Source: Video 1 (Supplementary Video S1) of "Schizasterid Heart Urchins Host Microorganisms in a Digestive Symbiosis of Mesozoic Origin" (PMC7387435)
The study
The authors examine the intestinal caecum, a blind-ending side pouch of the hindgut, in the burrowing, deposit-feeding heart urchin Brisaster townsendi and its relatives. They use dissection, 3D imaging, light and electron microscopy and 16S rRNA gene sequencing to describe the organ's structure and contents.

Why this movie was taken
It is the live light microscopy part of the description of the contents. Caeca were cut out of larger, freshly vivisected wild animals from off Southern California; the contents were drawn out with a plastic pipette, placed on a slide, covered and observed immediately. Monochrome camera, 60x oil immersion objective; no stain or fluorescent marker is mentioned, so grey levels show only optical contrast. Single panel, edited, with a title card and text captions; one caption reads "Large spiral-shaped bacteria ca. 10 µm long". No treatment or comparison group is described. Frame interval and playback speed are not stated; no clock or scale bar is seen in the frames checked.

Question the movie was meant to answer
What shapes and sizes of objects are present in the fresh contents of the caecum, and does any of them move by itself, and if so how?

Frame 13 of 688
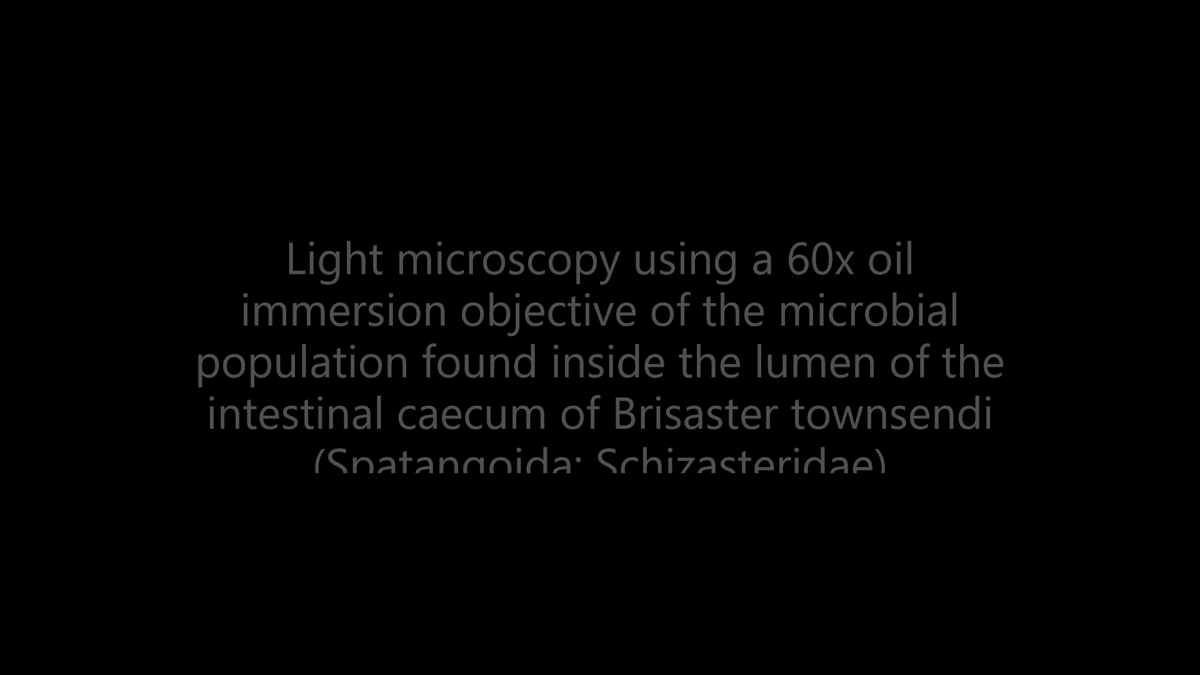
The system is the intestinal caecum of *Brisaster townsendi*, a blind pouch opening off the hindgut of a heart urchin that swallows sediment for the organic matter in it. In deposit feeders generally, the main gut tube carries sand and mud through continuously, whereas a blind side pouch can hold fluid back from that flow, so slow-growing microbes there are less likely to be washed out. Such a pocket is probably low in oxygen, fed by dissolved material from the gut fluid and host wall, and would favour anaerobes; fermentation or sulfate reduction are plausible there, but this movie cannot measure them.

The experiment draws out the luminal contents and views them alive and unstained, asking which cell shapes occur and whether any cells propel themselves. True swimming should show as directed paths, turns or body rotation that differ between neighbours; Brownian motion only jitters, and drift carries everything together. Removal from the pouch also exposes the cells to air, warming and a confined film, so their vigour may differ from that inside the animal.

No cells are visible yet: the frame is a title card naming a "microbial population" in the caecal lumen, so the community's state and motility remain unknown.

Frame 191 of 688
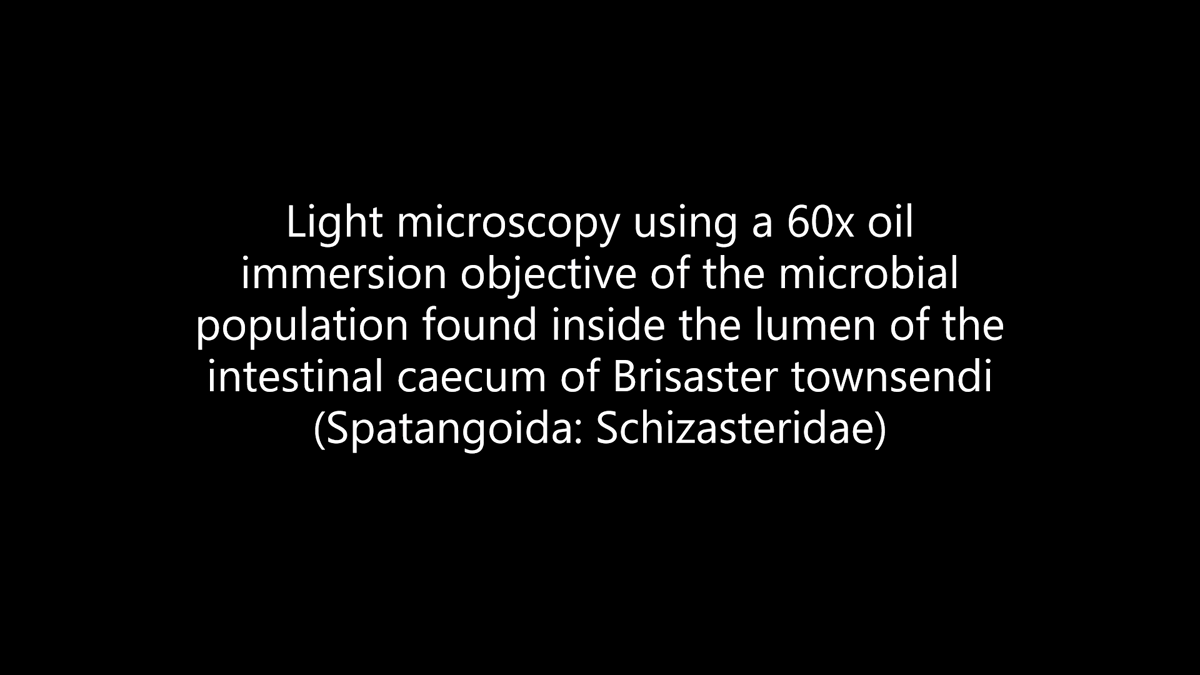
The caecal community has still not come into view: the title card stays up through this interval, so nothing can yet be said about which cells live in the pouch or whether they swim. The card's full text places the sampled material in the lumen, meaning the fluid held inside the pouch. That matters for reading what follows, because drawing out fluid by pipette favours cells that are free or only loosely attached, and microbes anchored firmly to the caecal wall would probably be under-represented. The card's term "microbial population" is the authors' label; this movie has not yet shown it, and shape and motility alone will not identify lineages or reveal what the cells do for the urchin.

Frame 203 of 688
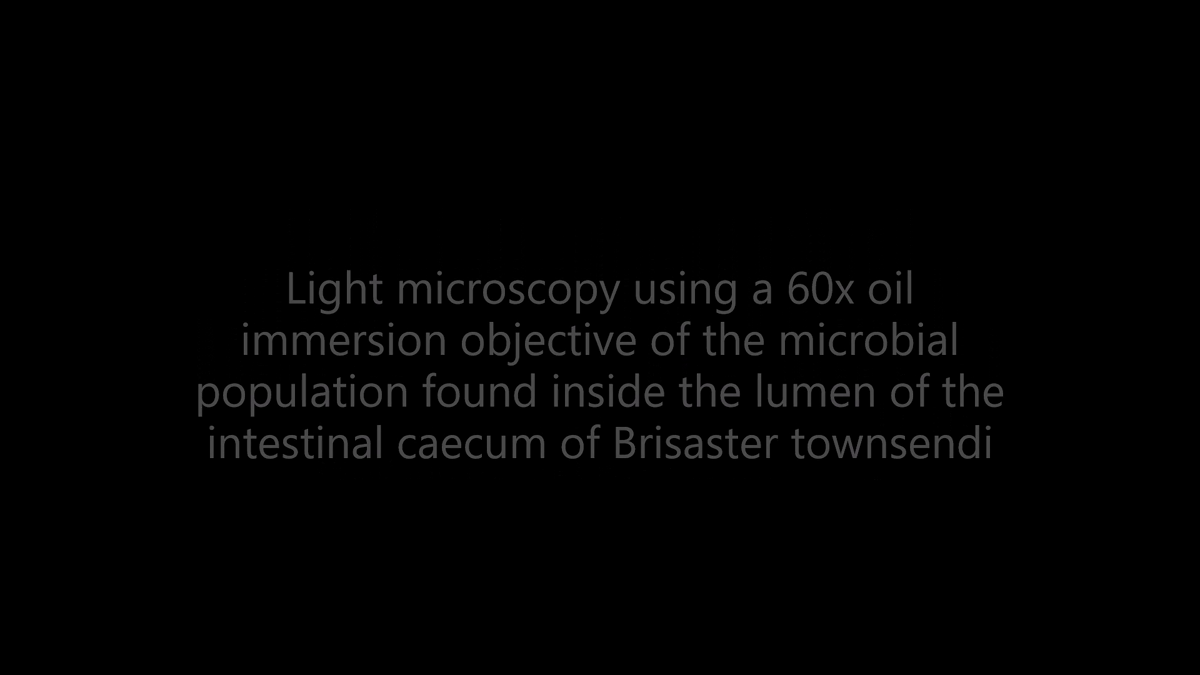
The caecal contents are still out of sight: the title card is only sliding away and fading, so this interval shows no cell and no motility, and the earlier notes stand unchanged. The movement here belongs to the edited text and carries no biological information.

One point will matter once the fluid appears. Because the preparation is unstained, a cell will be visible only through its optical contrast with the surrounding fluid. Larger or thicker cells, such as the spiral forms about 10 µm long that the authors caption elsewhere in the movie, should therefore be easiest to recognise, while very small or thin bacteria may be missed or confused with fine sediment particles. What stands out first will probably not reflect the true proportions of the community living in the pouch.

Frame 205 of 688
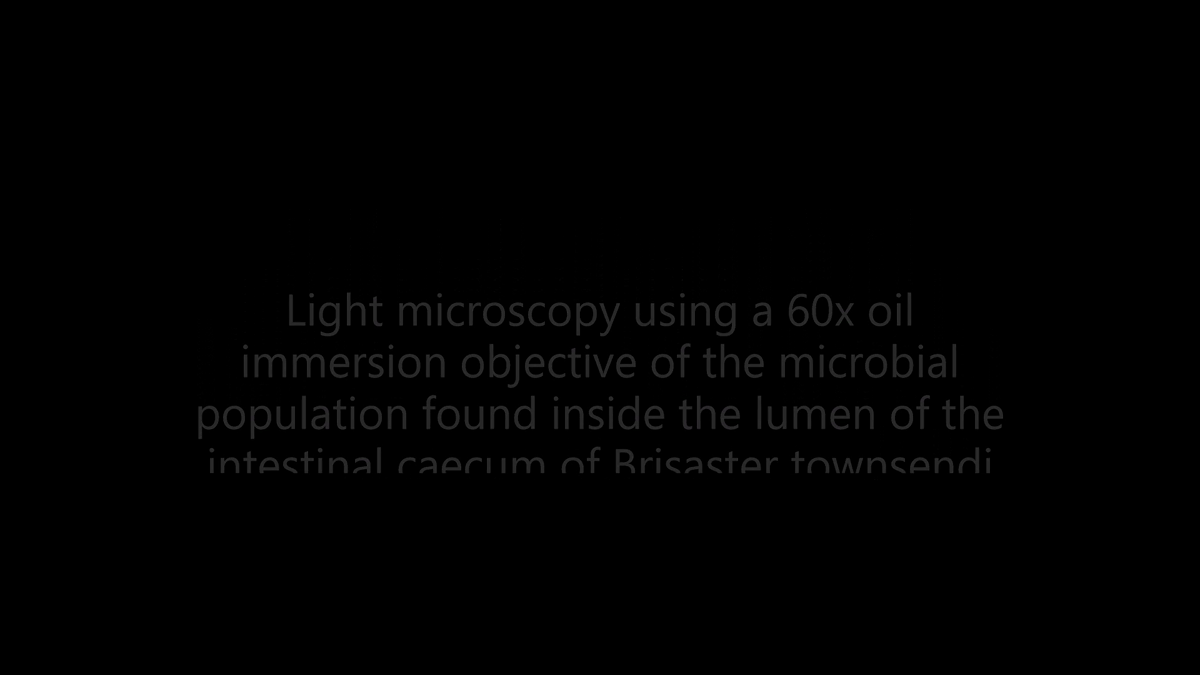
The caecal microbes remain unseen: over these two frames the title card only fades further and slips out of view, and even with the dark background brightened no cell, particle or fluid can be made out behind the text. This interval therefore gives no evidence for or against motility, and the earlier notes stand.

The blank field is a gap in the editing and says nothing about how many cells the pouch holds. Nor does the edit show how long the fluid sat on the slide before filming. The background says the contents were observed immediately, so the first living view probably catches the cells soon after they left the animal, but any slowing or stillness seen later could reflect exposure to air or warming as much as their normal behaviour in the caecum.

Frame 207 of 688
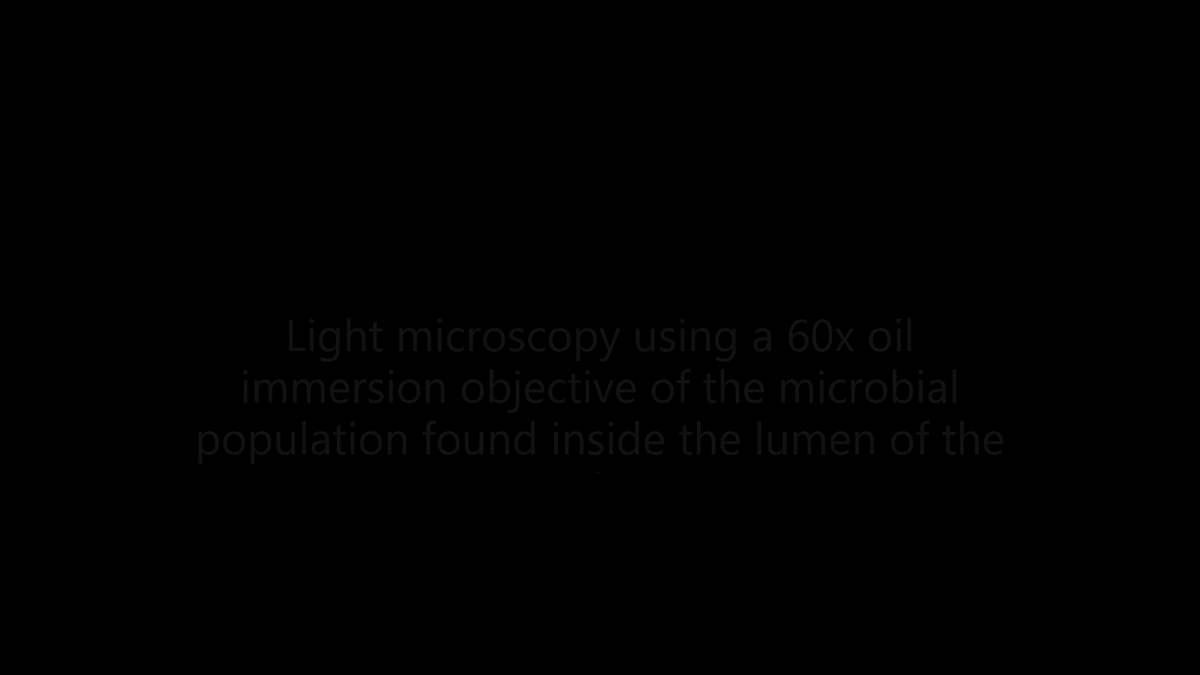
The caecal microbes are still not on view: the title card has only slid and dimmed a little further, so this interval adds nothing on which cells live in the pouch or whether they swim. The faint specks that strong brightening brings out around the lettering are compression residue of the moving text, and should not be read as small bacteria or sediment grains in the fluid.

The earlier notes therefore stand. The first useful evidence will come when living fluid appears and neighbouring objects can be compared: independent paths would point to self-propulsion, whereas shared motion would point to flow under the coverslip.

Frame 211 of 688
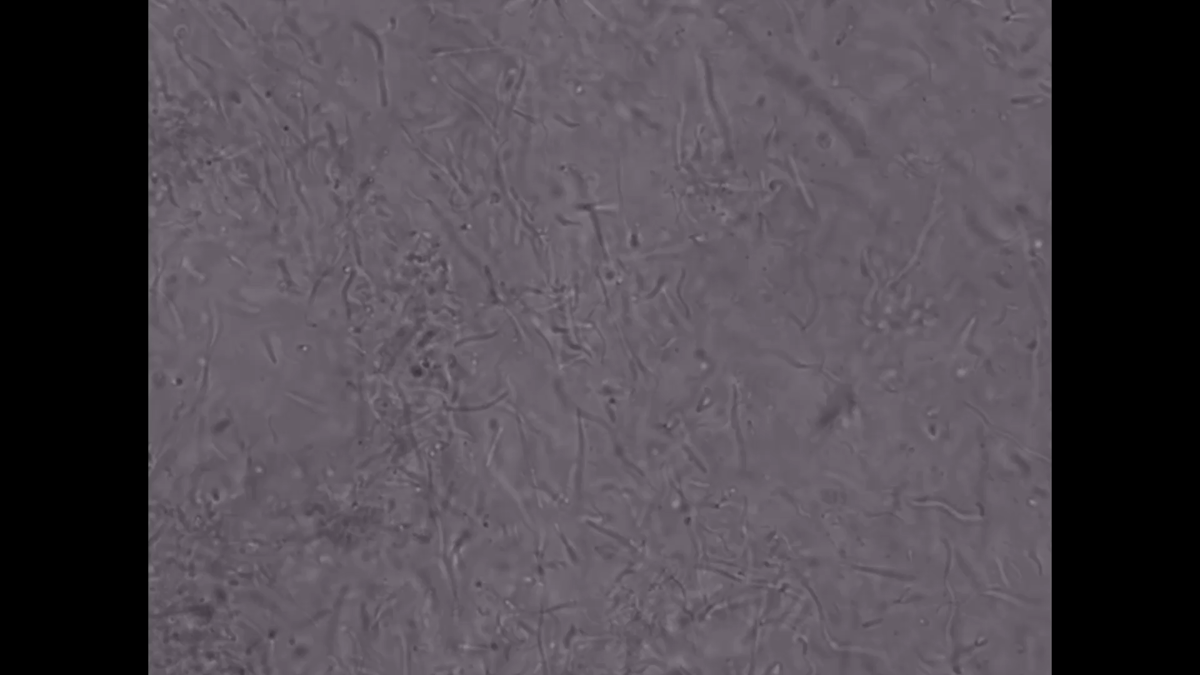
The caecum's fluid comes into view packed with microbes, so the pouch holds a dense, mixed-shape community rather than mainly swallowed sediment. Short straight rods lie among curved cells and long, gently wavy filaments. Some of the bent forms could be spirals, but a helical body is not clear here. The filaments may be chains of cells that stayed joined after division or single cells that elongated without dividing; no cross-walls can be resolved. Few objects look like mineral grains, which fits a side pouch bypassed by the sediment stream, although pipetting could also have left heavier grains behind.

Tangled cells and granules form loose clumps between more open areas, probably microbes held by mucus, extracellular polymer or host debris, or simply pressed together under the coverslip. Cells appear darker or brighter than the fluid partly because they lie at different focal depths, so tone does not separate types. One living frame cannot show motility.

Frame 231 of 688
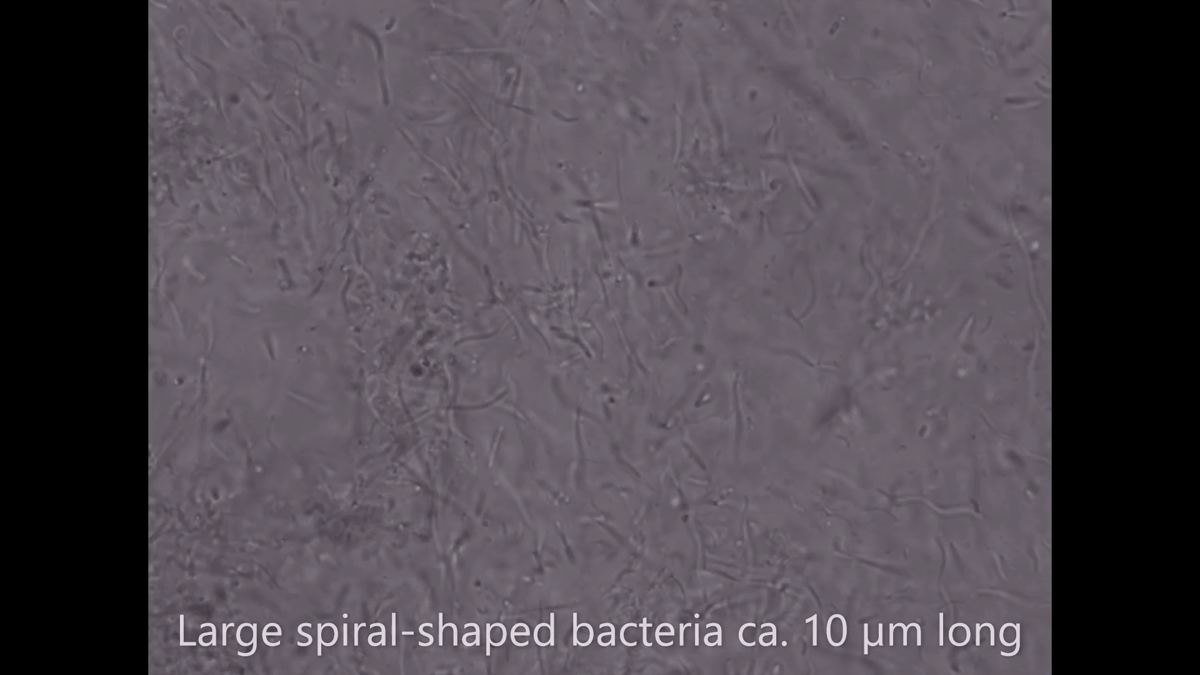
Most of the caecal community stays in place, while a few cells among the stationary ones differ individually. Beyond the straight rod, a short dark cell that lay slantwise now points in another direction, as if it had pivoted on the spot, and the wavy cell on the far side carries its bends at slightly different places along the body. Rods, tangles and the long filaments above the central clump keep their places, so no strong flow or refocusing has occurred. A pivot of a short, loosely held cell could be thermal tumbling, and a change of bends could be a cell rolling, flexing or tilting. Small granules shift only slightly, as Brownian motion would predict.

The opening picture is held still until just before this frame, so only two moments are being compared and neither speed nor direction can be read.

The caption now names large spiral bacteria about 10 µm long but points to no particular cell. In spirochetes, flagella housed inside the cell envelope drive the whole body to roll or undulate (PMC7225975); two pictures cannot show whether that happens here. The many still cells may be entangled, non-motile or inactive.

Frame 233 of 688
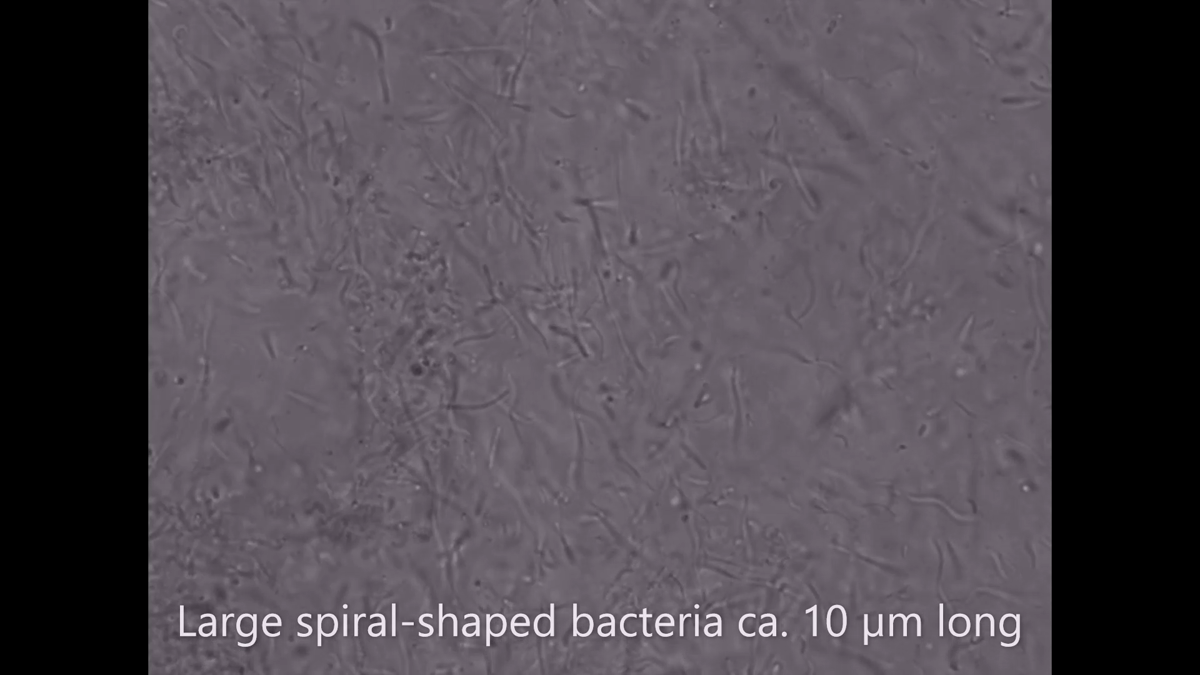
A few long, thin cells change while the rest of the community stays still, but this interval adds only one new picture and so cannot show swimming. Above the central clump, a slender filament loses most of its contrast, and another near the upper edge comes into focus over much of its length. Neighbouring rods and the dark, curved cell at the clump's margin keep their places, so a general flow or refocusing is not the reason. Cells this long diffuse slowly, but one that rolls, flexes or tilts slightly could leave the thin focal layer without travelling at all.

On the far side, a dark cell overlapping the wavy one is no longer seen, and the wavy cell's bends now sit at different places along its body although the cell as a whole has not moved. That is the most interesting change, because a helical cell turning about its own axis would look like this; so would a cell that simply flexed. The tightly curled cell beside the straight rod remains there. The clump's cells are probably held by matrix or crowding.

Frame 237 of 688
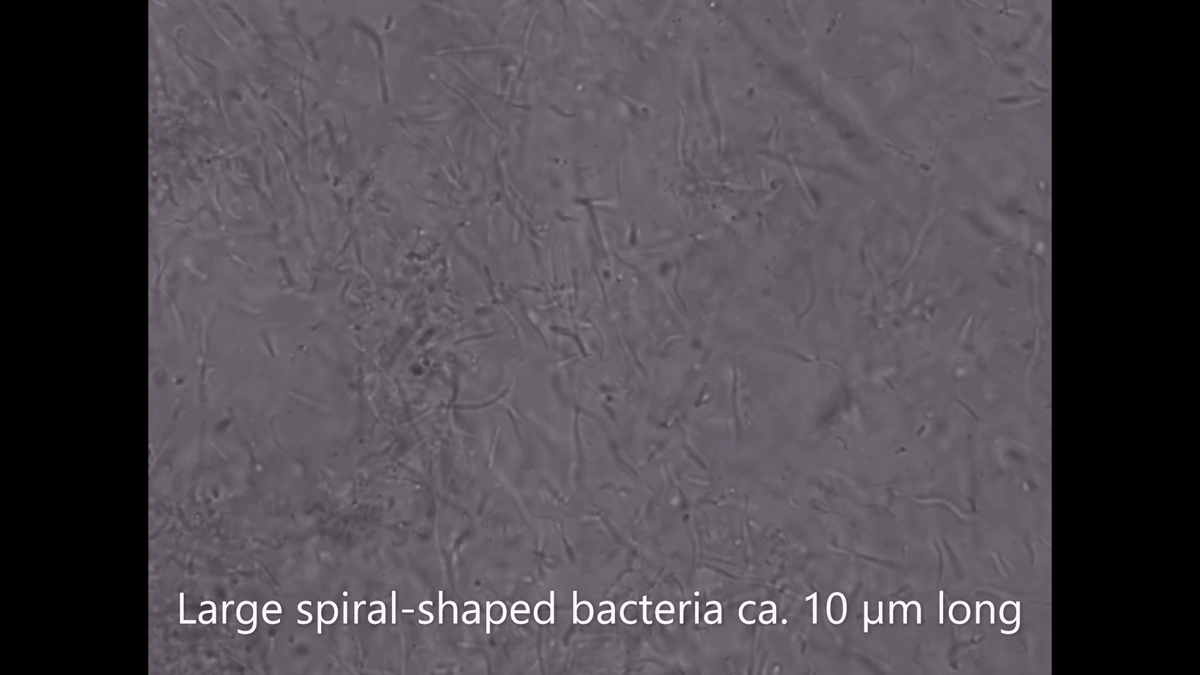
The caecal community is still mostly stationary, with only a few slender cells changing individually in the one new picture this interval contains. The long filament near the upper edge that had just come into focus becomes paler and loses its dark lower stretch. In the open fluid beside the central clump, away from the tangle, a thin filament stands out more clearly and lies slightly differently. The clump, its curved marginal cell and neighbouring rods stay put, so these are local changes, more likely tilting or rolling through a shallow focal layer than flow; no cell has moved along a path.

The wavy cell on the far side holds its place, but its bends sit slightly farther along the body than in the previous picture. The step is small and could be flexing or tilting, yet it is what a body wave or a slowly turning helix would give. A cell can therefore be active without getting anywhere, for instance if one end is stuck, and staying put does not by itself mark a cell as inactive or non-motile.

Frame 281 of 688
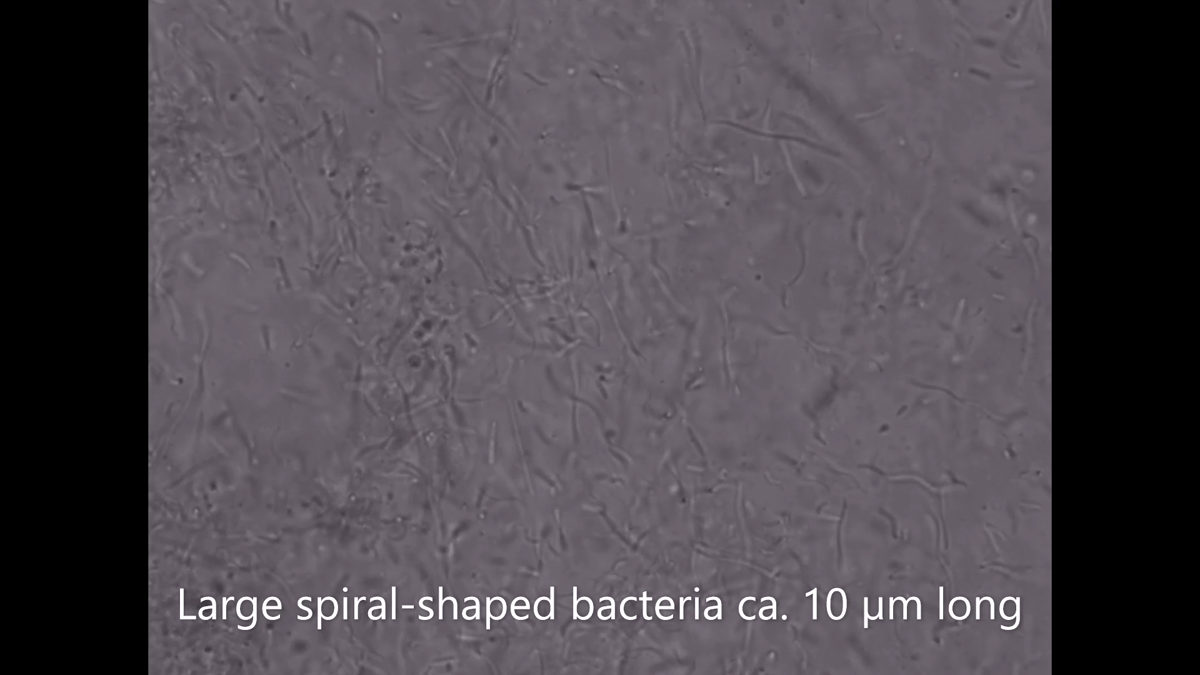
The wavy cell on the far side is actively working its body: its bends run in sequence from the end nearer the clump to the far end, about one cycle every six successive pictures, while the cell as a whole stays in place. Straight and curved cells elsewhere that also stay in place show no such wave, so camera shake is not the cause. In spirochetes, turning flagella send waves along the body to give thrust (PMC7225975), and a rigid spiral rotating about its axis would look much the same in a flat view. This cell gains no ground, so it is probably caught at an end or on neighbouring material.

Below it, a short S-shaped cell emerges and slides along its own length away from the wavy cell, covering roughly half a body length or more by frame 275, while a small particle and short rods nearby hold still. That is the best sign of swimming so far.

Near the end, rods, wavy cell and clump all shift the same way, roughly opposite to the S-shaped cell's heading, the far side about twice as far as the clump. Fluid creeping under the coverslip would do this, perhaps from a touch on the focus or slide. The clump's curved marginal cell also drops from view then, so its loss cannot be counted as swimming. Flow now has to be subtracted before later movement is read.

